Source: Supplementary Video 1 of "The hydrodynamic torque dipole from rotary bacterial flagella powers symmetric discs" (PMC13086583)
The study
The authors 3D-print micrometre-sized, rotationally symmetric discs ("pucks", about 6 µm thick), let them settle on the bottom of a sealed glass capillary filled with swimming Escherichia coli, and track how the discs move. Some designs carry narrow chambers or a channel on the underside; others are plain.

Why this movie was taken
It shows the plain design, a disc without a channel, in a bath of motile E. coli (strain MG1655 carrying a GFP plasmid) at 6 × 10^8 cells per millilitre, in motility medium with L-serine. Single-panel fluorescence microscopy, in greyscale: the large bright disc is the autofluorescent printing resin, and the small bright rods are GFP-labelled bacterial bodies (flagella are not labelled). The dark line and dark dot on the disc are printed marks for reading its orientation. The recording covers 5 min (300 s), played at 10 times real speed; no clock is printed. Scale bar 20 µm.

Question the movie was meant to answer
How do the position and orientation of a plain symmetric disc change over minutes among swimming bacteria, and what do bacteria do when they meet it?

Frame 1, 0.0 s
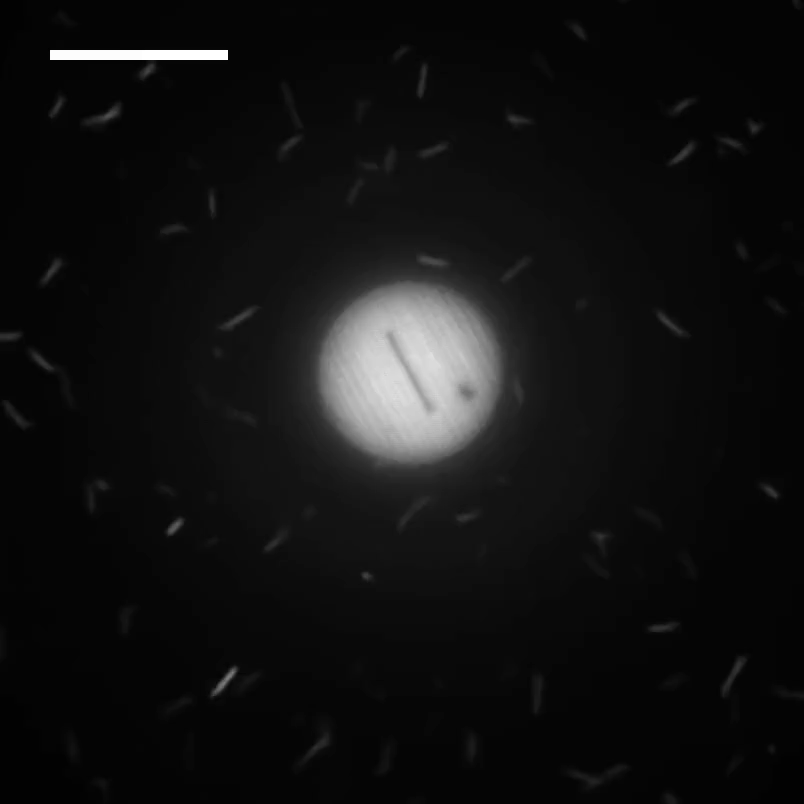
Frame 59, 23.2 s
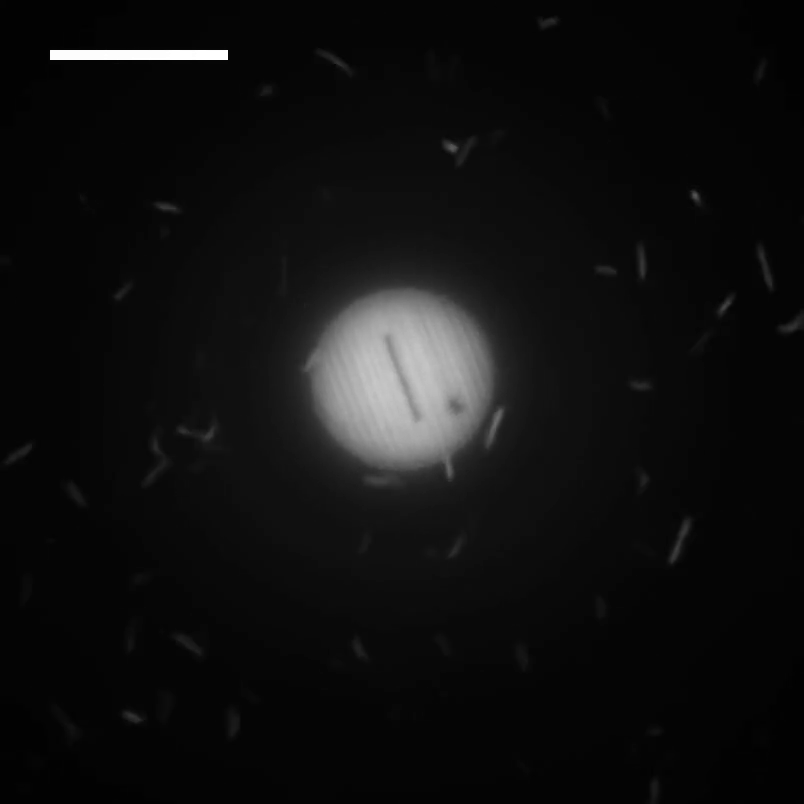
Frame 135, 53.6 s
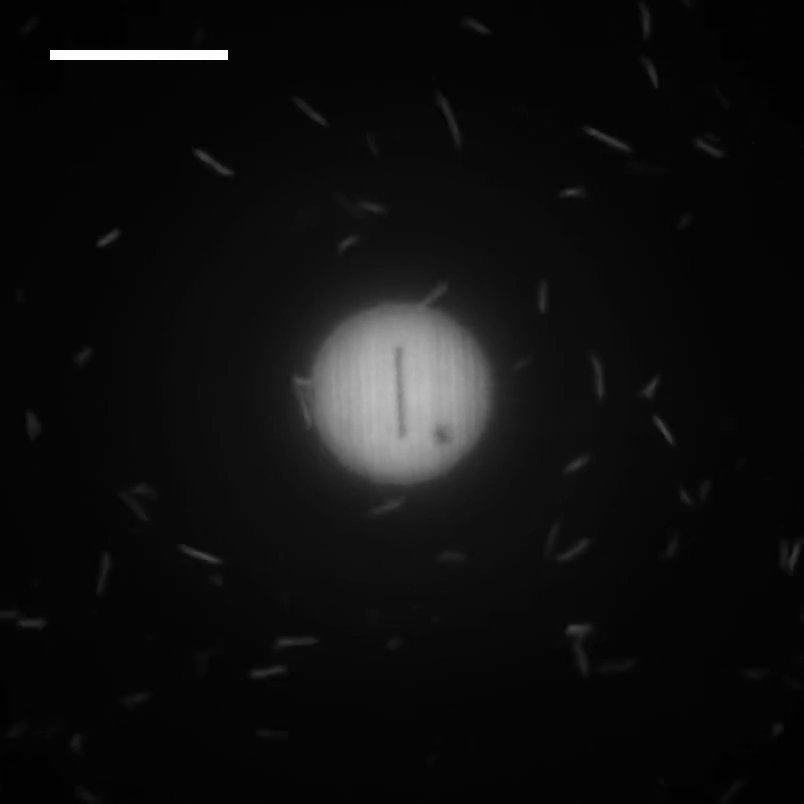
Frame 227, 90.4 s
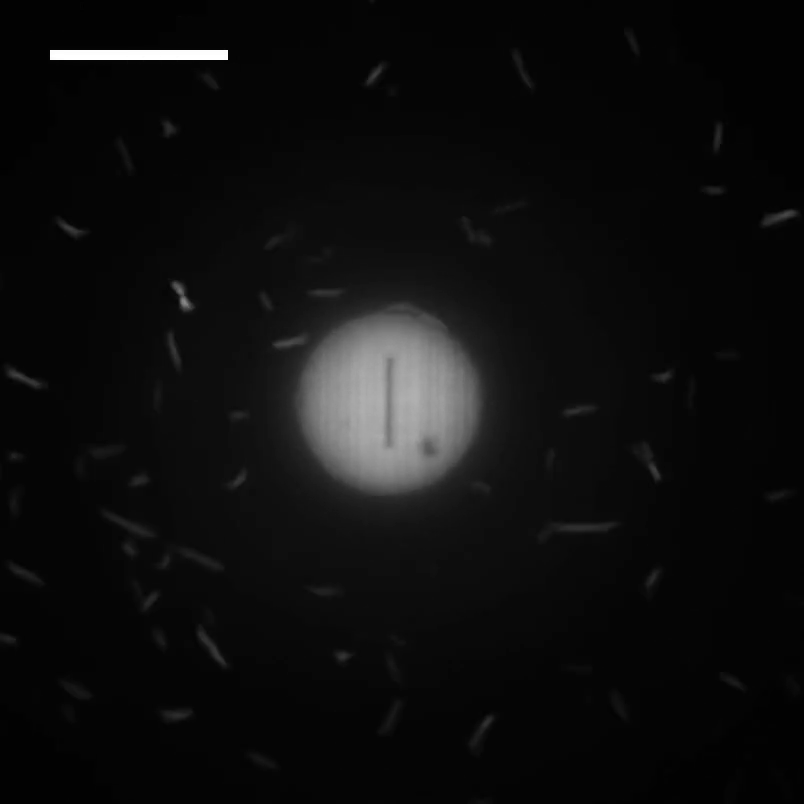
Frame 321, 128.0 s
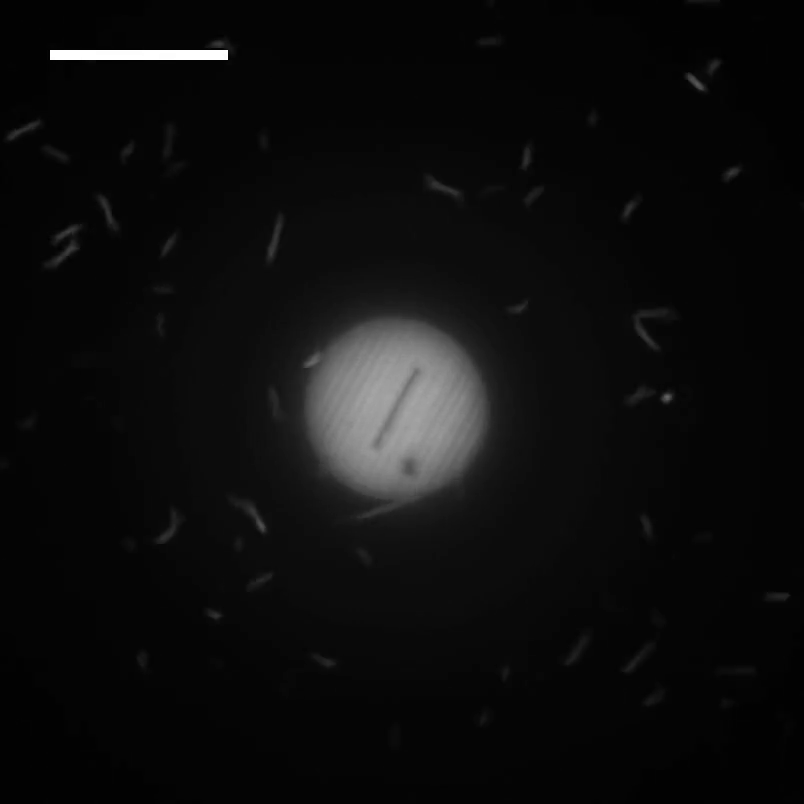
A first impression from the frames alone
A plain disc with no chambers or channel still turns one way, about 133° clockwise in five minutes. Frames: the line and dot turn clockwise by about 27° at 53.6 s, 83° at 165.6 s, just over 100° at 240.8 s and about 133° at 300 s, with only small reversals. Estimate: thermal turning of a disc this size near a floor should be roughly 15–30° over this time, and unbiased bacterial kicks should have no preferred sign. Knowledge: an E. coli body and its flagellar bundle counter-rotate, and near a surface this gives a twist of fixed sense whatever the heading. Inference: random visits could therefore add up to a steady torque on an unstructured object, while the net pushes largely cancel. One disc cannot prove the sign is reproducible.

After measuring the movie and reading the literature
Plain disc slowly turns clockwise among swimming bacteria
A plain printed disc turned about 133 degrees clockwise in five minutes among swimming E. coli, which is the paper's own first result and is put down there to bacteria that swim in clockwise curves striking its edge.

The disc in this one movie turns as the first reader said. Tracking its texture and printed marks gives 133° clockwise in 300 s (127° by summed steps), at a fitted 0.0081 rad/s, and all four of the reader's angles are matched. Fifteen of fifteen 20-s blocks are clockwise, but only 233 of 375 single steps, and the disc falls back by up to 9.4°. The tracker returned imposed rotations exactly.

Wandering does not explain it. The authors' bacteria-free disc implies a spread of about 11° in 300 s, less than the reader's 15-30° estimate; active noise implies 21-33°.

No other movie shows a plain disc, so the repeat could not be tested in pixels. The chambered and channelled discs in the other three movies turn as captioned, including six of six in Video 4, which checks only the sign convention.

The finding is the paper's opening result. Text, Fig. 1b,c and movie caption report slow clockwise rotation of plain discs, 17 in three sizes, with rate falling as 1/R. One trace per size is plotted; that all turn clockwise rests on the authors' statement.

The mechanism was not seen here. The paper holds that E. coli swim in clockwise arcs near glass, making rim collisions asymmetric, and its estimate of about 1e-2 rad/s, using counts from this movie, fits the measured rate. My own tests did not support it: rod tilt at 2-7 µm from the rim was null, with a detector shown to recover large imposed tilts, and rim-cell count did not predict turning (r = 0.06). Neither test is sharp enough to refute it, since the expected asymmetry is about 0.1 and cells travel about 11 µm between kept frames.

The reader's mechanism is therefore partly right: the sense goes back to body/flagella counter-rotation near a wall, but the paper applies the direct contactless twist to cells confined under discs, and rectified pushing to plain discs. No measurement here separates the two.

The line and dot together lack mirror symmetry and are real recesses. Their handedness suggests that they face up, away from the glass (inference by eye), so they are an unlikely cause.

Verdict: a real rotation, already reported, plotted and explained by the authors. I found no non-motile-cell control in the text.

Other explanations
1. Thermal or unbiased active wandering: excluded as the whole cause in this disc (about 12 thermal SD, 4-6 active SD, 15 of 15 blocks). Under 1%, also given the paper's report of one sign in all plain discs.
2. Direct torque-dipole traction from cells skimming the rim. For: same sign. Against: the paper says cells do not cross underneath, and doubling channel height to 4 µm cuts the effect by nearly 50%, so unconfined cells should couple weakly. Not separated by any measurement here; my null tilt and count results do not favour collisions over it. About 15% as main cause.
3. Printed line and off-centre dot form a mirror-asymmetric recess that rectifies cells. The SEM shows real recesses. Comparing mark handedness by eye in the SEM, in channel discs said to face down, and in this disc suggests that the marks face up here: inference from few images. About 3%.
4. A cell stuck to or under the disc: none rides with it in the 16 frames viewed, 635-665; other times were not inspected this way. About 1%.
5. Stage or camera rotation: no independent landmark in this movie was tracked to test it, but the paper's repeats and 1/R scaling make it under 1%. A mirrored display is not excluded in absolute terms (view from above or below is not stated in what I read); the sense agrees with the captions of 3 of 3 other movies.

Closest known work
PMC13086583 (opened; the source): same movie, same observation and sign, 17 plain discs of three sizes, with a mechanism. Nothing is left as new in the observation.
Its reference 20 (same group; not opened, known only through the source text; searches 11 and 26 did not find it): colloidal aggregates turn clockwise on glass and anticlockwise at an air-water interface, with the toy model reused here; irregular aggregates rather than printed discs.
PMC5493761 (opened in passages): nearest other paper opened; bacteria-driven micromotors and shape-asymmetric ratchets; no passage returned describes a symmetric object turned by track chirality.
PMC2906854, PMC2824308 (tried, not in the open collection).
PMC5822344 (abstract only): E. coli microcolonies at an air-liquid interface turn with no preferred sense. PMC4438609 (abstract only): simulations of wall slip setting the sense of E. coli circles.

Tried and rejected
Signed rod tilt near the rim as a sign of asymmetric collisions: null at 2-7 µm, by a detector that recovers the sign and about 70% of an imposed tilt; too coarse for the small asymmetry expected. Rim-cell count against turning rate: r = 0.06. Burst at frames 635-665 as one stuck cell: several cells come and go. Chiral marks as a ratchet: marks inferred to face up.

